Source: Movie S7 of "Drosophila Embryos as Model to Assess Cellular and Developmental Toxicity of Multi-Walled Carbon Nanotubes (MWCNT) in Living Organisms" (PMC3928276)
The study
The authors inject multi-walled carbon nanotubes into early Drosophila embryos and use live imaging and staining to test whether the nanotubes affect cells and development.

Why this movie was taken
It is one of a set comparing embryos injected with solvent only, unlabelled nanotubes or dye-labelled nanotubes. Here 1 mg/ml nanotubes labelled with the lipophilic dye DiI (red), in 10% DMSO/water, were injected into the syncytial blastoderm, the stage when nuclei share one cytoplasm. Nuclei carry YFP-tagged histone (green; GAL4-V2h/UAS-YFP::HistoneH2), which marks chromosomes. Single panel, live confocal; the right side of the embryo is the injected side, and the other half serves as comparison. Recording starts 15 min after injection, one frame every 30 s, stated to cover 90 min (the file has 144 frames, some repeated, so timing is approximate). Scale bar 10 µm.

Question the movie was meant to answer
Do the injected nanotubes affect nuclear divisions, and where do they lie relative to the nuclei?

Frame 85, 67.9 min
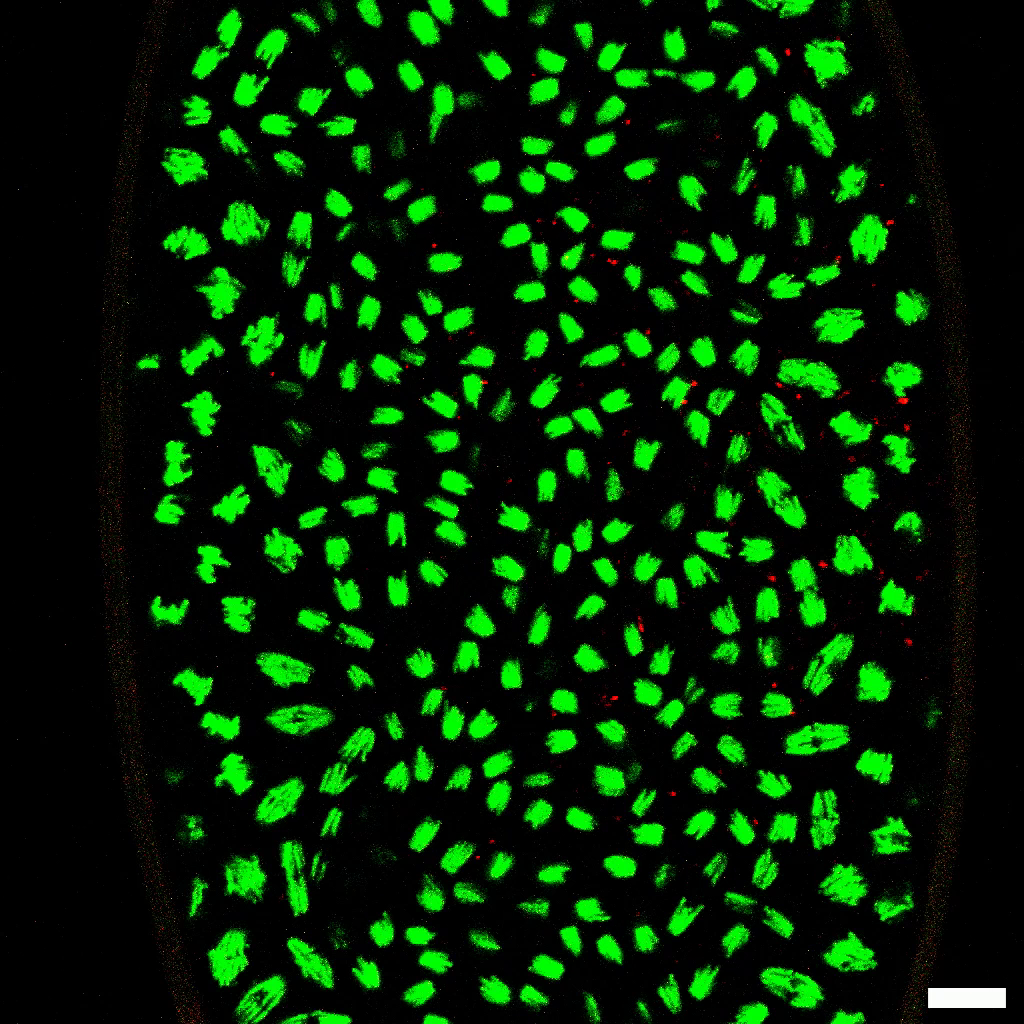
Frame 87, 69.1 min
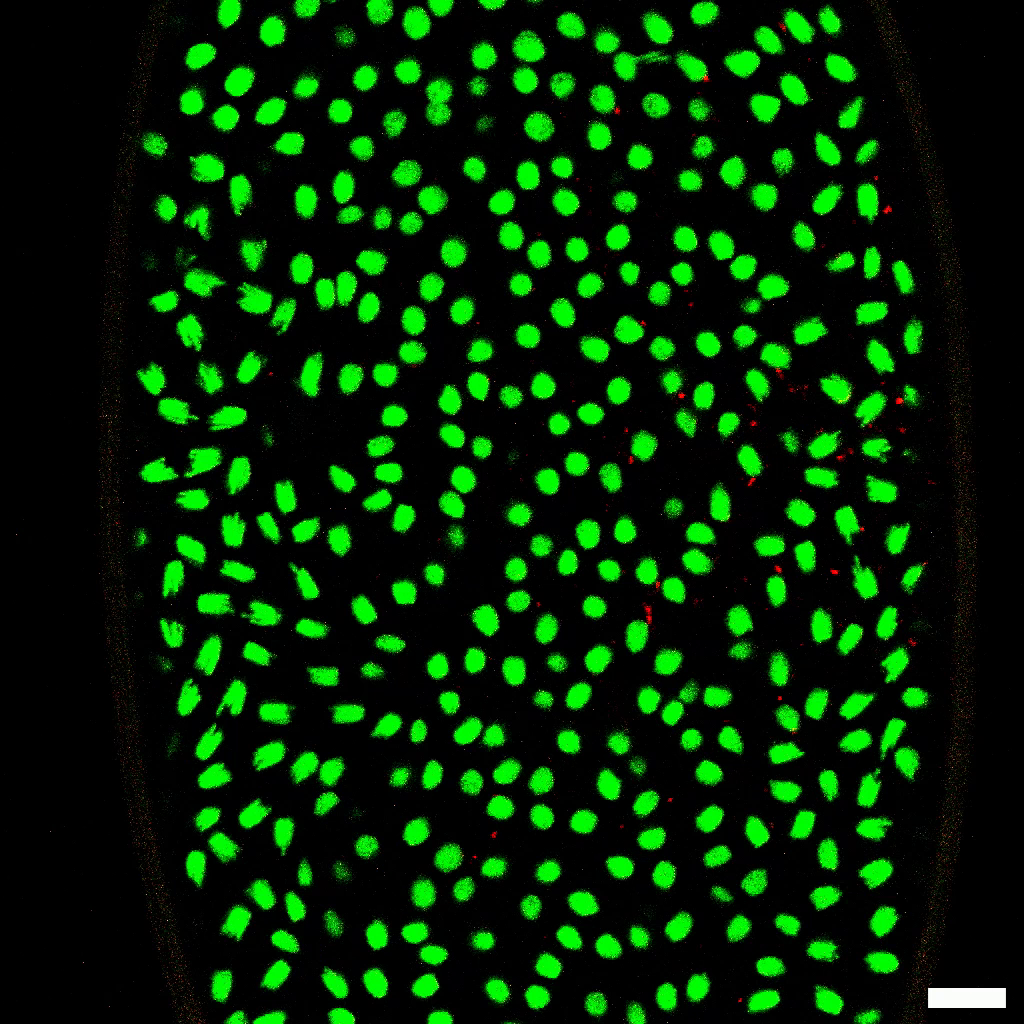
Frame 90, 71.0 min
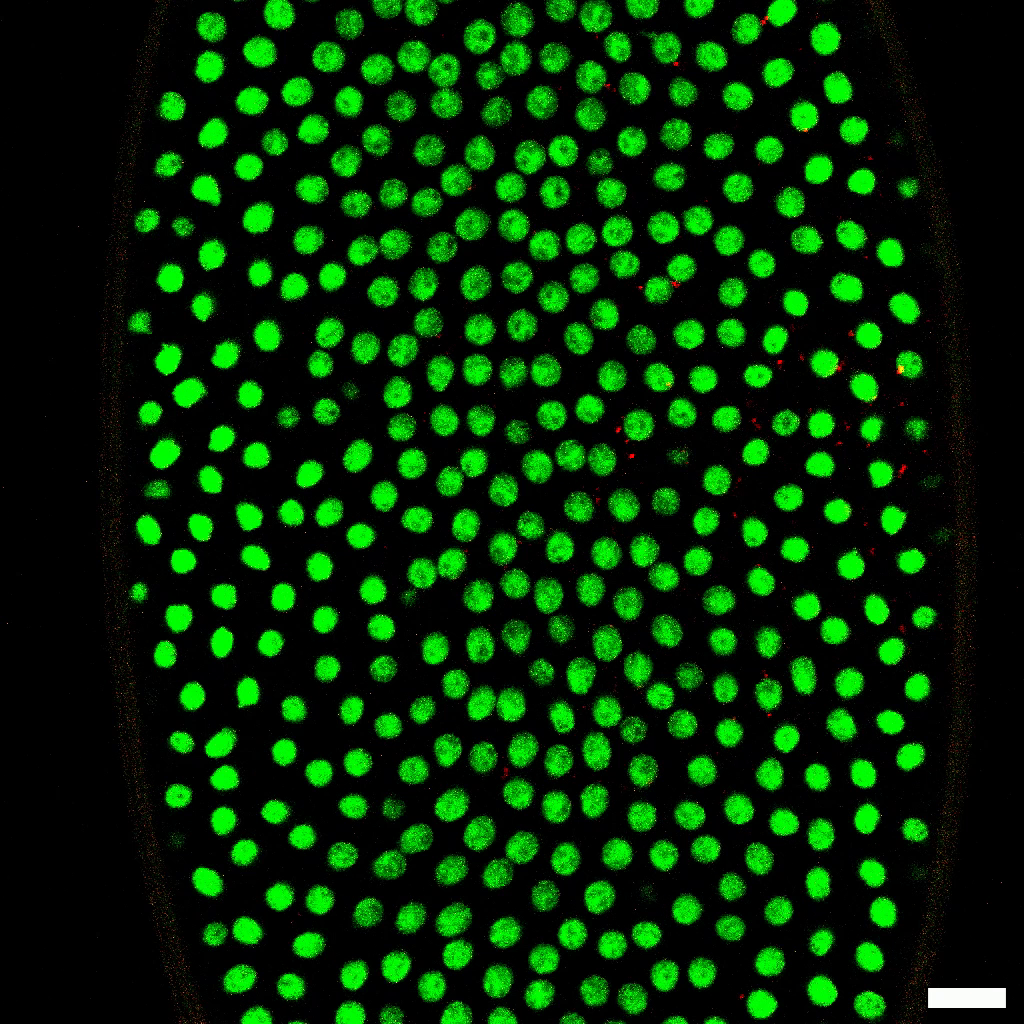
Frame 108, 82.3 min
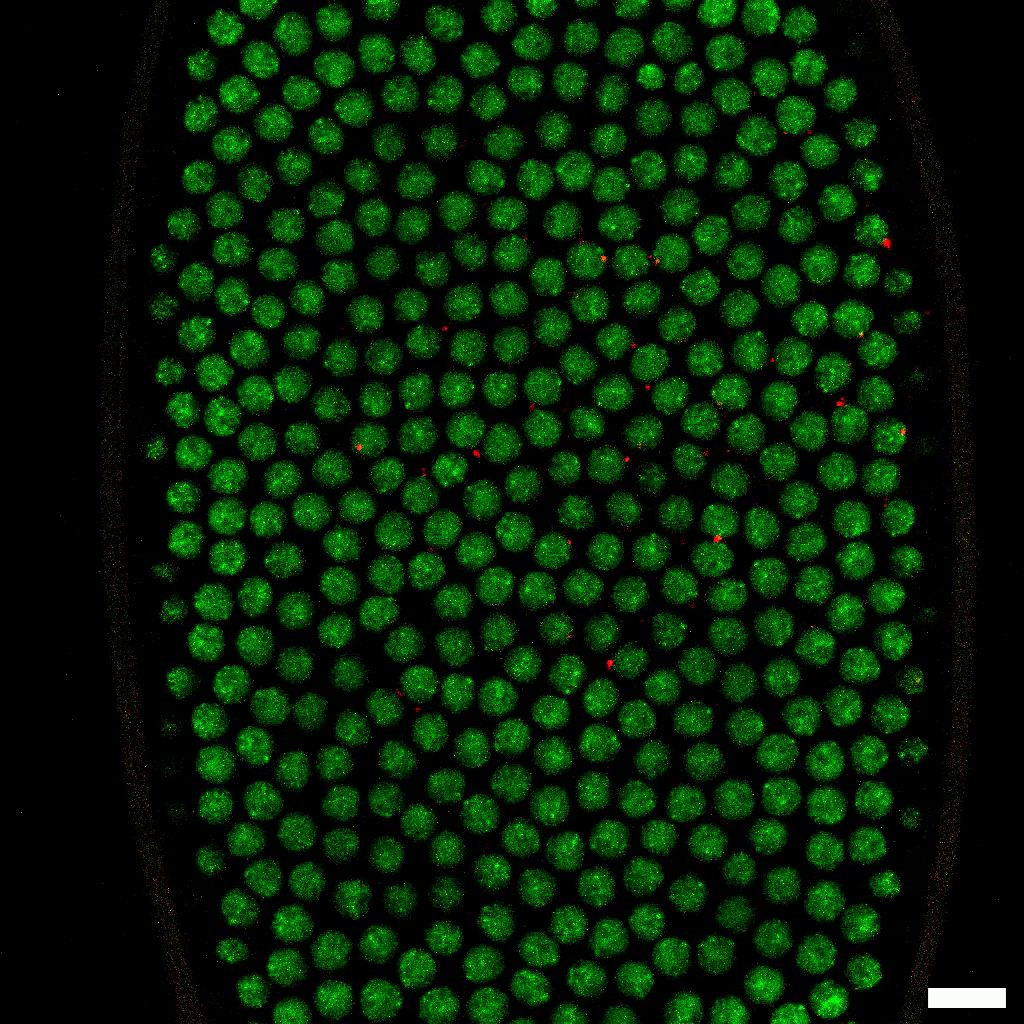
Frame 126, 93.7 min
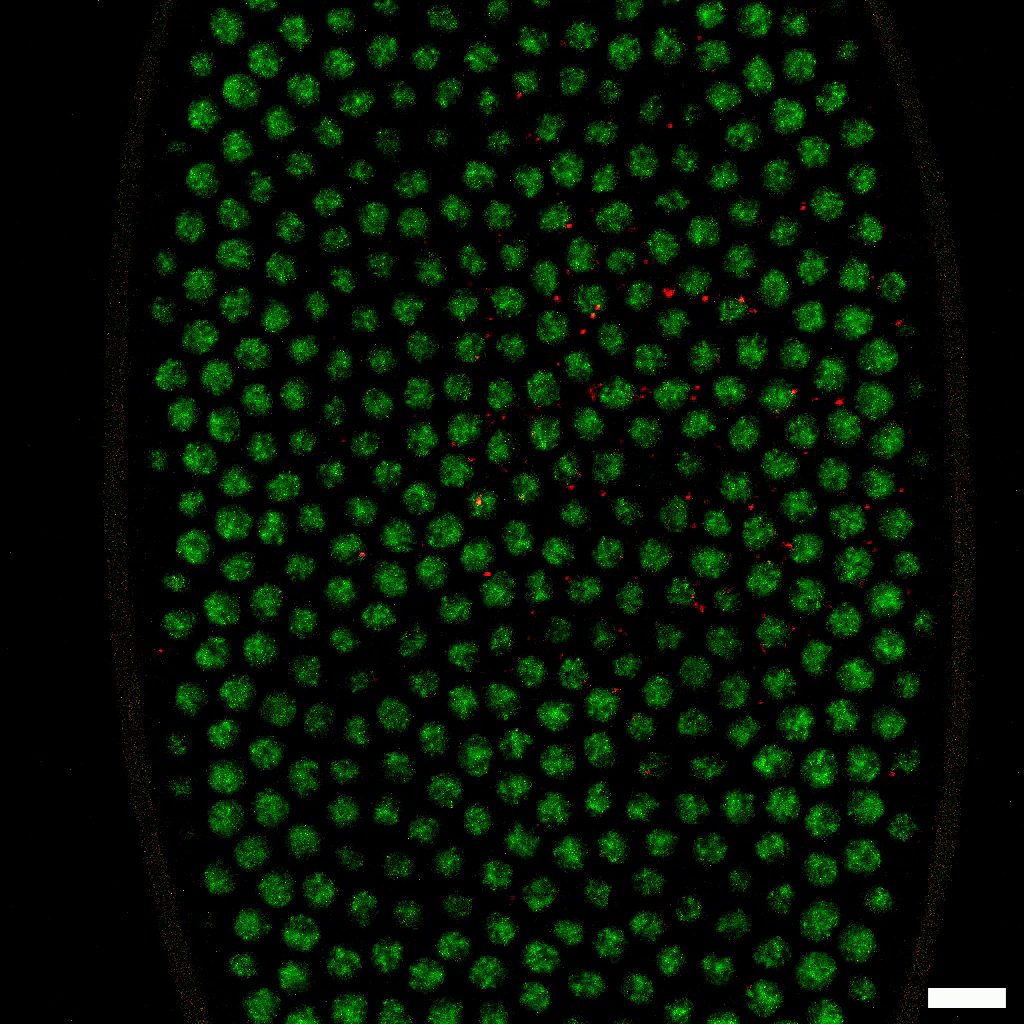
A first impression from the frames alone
A chromatin bridge in the third mitosis is followed by loss of both daughters more than 15 labelled minutes later. Seen: histone-YFP strands still join this pair at 69.1 min while its neighbours have rounded up. The earlier notes follow both daughters through near-normal swelling, then shrinkage from about 80 min and disappearance by about 86 and 88 min. Established: damaged or missegregated syncytial nuclei can drop out of the cortical layer. Inference: both sisters were marked at mitosis, but removal came only well into the long interphase, perhaps when checkpoint activity or cellularization tests anchorage. The link came before any clump touched the pair, so nanotubes are not implicated.

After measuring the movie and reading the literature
Nuclei joined at division later vanish together
In one fly embryo, two sister nuclei that stayed joined by a strand of chromatin after division swelled, then shrank and left the imaged surface layer about 10-13 minutes later, which resembles the known way fly embryos discard badly divided nuclei.

Fly embryos pass through a stage in which thousands of nuclei share one cytoplasm and divide just under the surface. Nuclei that divide badly can be dropped into the yolk. The question was whether one pair, left joined by chromatin in the third filmed mitosis, was later lost, and whether this is new.

Three things could not be tested: where the nuclei went, since at most 2 um of depth was scanned; whether their DNA was damaged; and what caused the bridge, since no uninjected movie is supplied.

The observation holds for one pair, 2 of 2 daughters. The mother plate looks ordinary. The daughters are joined at frame 84 and a strand lies between them through frame 88, fading at 90, while neighbours are already round. The pair sits near the top edge of the field, not mid-embryo. Two trackers follow both to their end, at frames 111-112 and 115-116. From about frame 105 their sections shrink to nothing, one after the other. Neighbours also lose about a tenth of their diameter, and the region shrinks further later, so drift contributes, but it does not account for the pair. The left daughter was denser before it shrank.

The delay needs correction. Every sixth frame is a repeat. At 30 s per real frame the nuclei vanish 10.5-12.5 min after the bridge, not more than 15. The resulting cycle of about 17.5 min fits the paper's 19.5 min bar better than the labelled 26 min.

Joint loss does not repeat in the two other histone movies. In the solvent control a bridged pair yields one compact, dwindling daughter and one near-normal sister. So joint loss holds for 1 of 2 bridged pairs followed to the end. In the unlabelled-nanotube movie similar nuclei dwindle, but parentage is lost to poor focus. At least one interior nucleus here was lost with no bridge seen.

No clump touches the mother or the early bridge in this section, although one abuts the right daughter from frame 87. The best explanation is ordinary fallout after failed chromosome separation; the causal link is inferred.

The source paper states the principle and reports no increase in fallout, without data. A 2026 study already gives the full sequence: segregation defects, always sister pairs, a damage response in the first minutes, then expulsion. Nothing established here goes beyond it. Whether bridge partners differ in damage is only a suggestion from two pairs.

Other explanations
1. Focus drift or local tilt of the surface: about 0.10. For: neighbours' half-maximum diameter falls about 11% over frames 105-116, and the centre and the nuclei around the gap shrink strongly at frames 120-144. Against: the pair shrinks by more than half over the same frames, and the left one is also brighter.
2. Tracking swap: about 0.02. Against: two detection settings and the near-continuous image strip agree.
3. Nanotubes caused the bridge: about 0.03. Against: no contact before it in this section, and a bridge with DMSO alone; contact outside the section not excluded. Nanotubes contributing to the loss after contact at frame 87 is not excluded, but the left daughter goes first and the contact seen is on the right one.
4. Light damage, DMSO or injection injury as cause of the bridge: cannot be separated from spontaneous error.
5. Removal timed by cellularization testing anchorage (first reader's idea): not tested. In the published account the response begins in the first minutes of interphase 14, so a late trigger is not needed.

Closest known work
PMC13197460 (Nat Commun 2026; opened by passages) is the nearest: every pairwise loss of cortical nuclei traced back was a loss of sisters; segregation defects and delayed telophase precede it at all temperatures tested (22-29 C), counted in interphase 14; SLBP falls in the defective daughters within about 4 min and further over about 10 min, after which they are typically expelled; DNA damage response shown. Same: defective mitosis 13, joint sister loss in interphase 14, delay of order 10-14 min. Differs: uninjected embryos, Histone-RFP, deep stacks, heat as the variable. Left as new here: nothing established; only a possible inequality between bridge partners. 
PMC3566930 (not opened, abstract only): reduced maternal MOF gives chromatid bridges and mitotic defects in early embryos. 
PMC5374399 (not opened, abstract only): nuclear ploidy and size tracked in live embryos. 
PMC3928276 (source, opened by passages): states the fallout principle, not this event.

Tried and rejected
No other strand outlasting rounding was noticed in the main movie at mitosis 12 or mitosis 13, by eye only. A second tracker meant to count losses in every movie gave many false ends in earlier cycles and its output was cut off before most control results, so loss rates per movie were not obtained; it is used only to confirm the pair. Automatic following of the DMSO pair failed after frame 132, so that case is visual. A check returned nothing and was rerun as a check. Labelled-minute delays were rejected in favour of counting non-repeated frames. 'Neighbours hold their size' was narrowed, because the capped area hides a fall of about a tenth seen in a check. Bridging rates cannot be compared between treatments with one movie each.

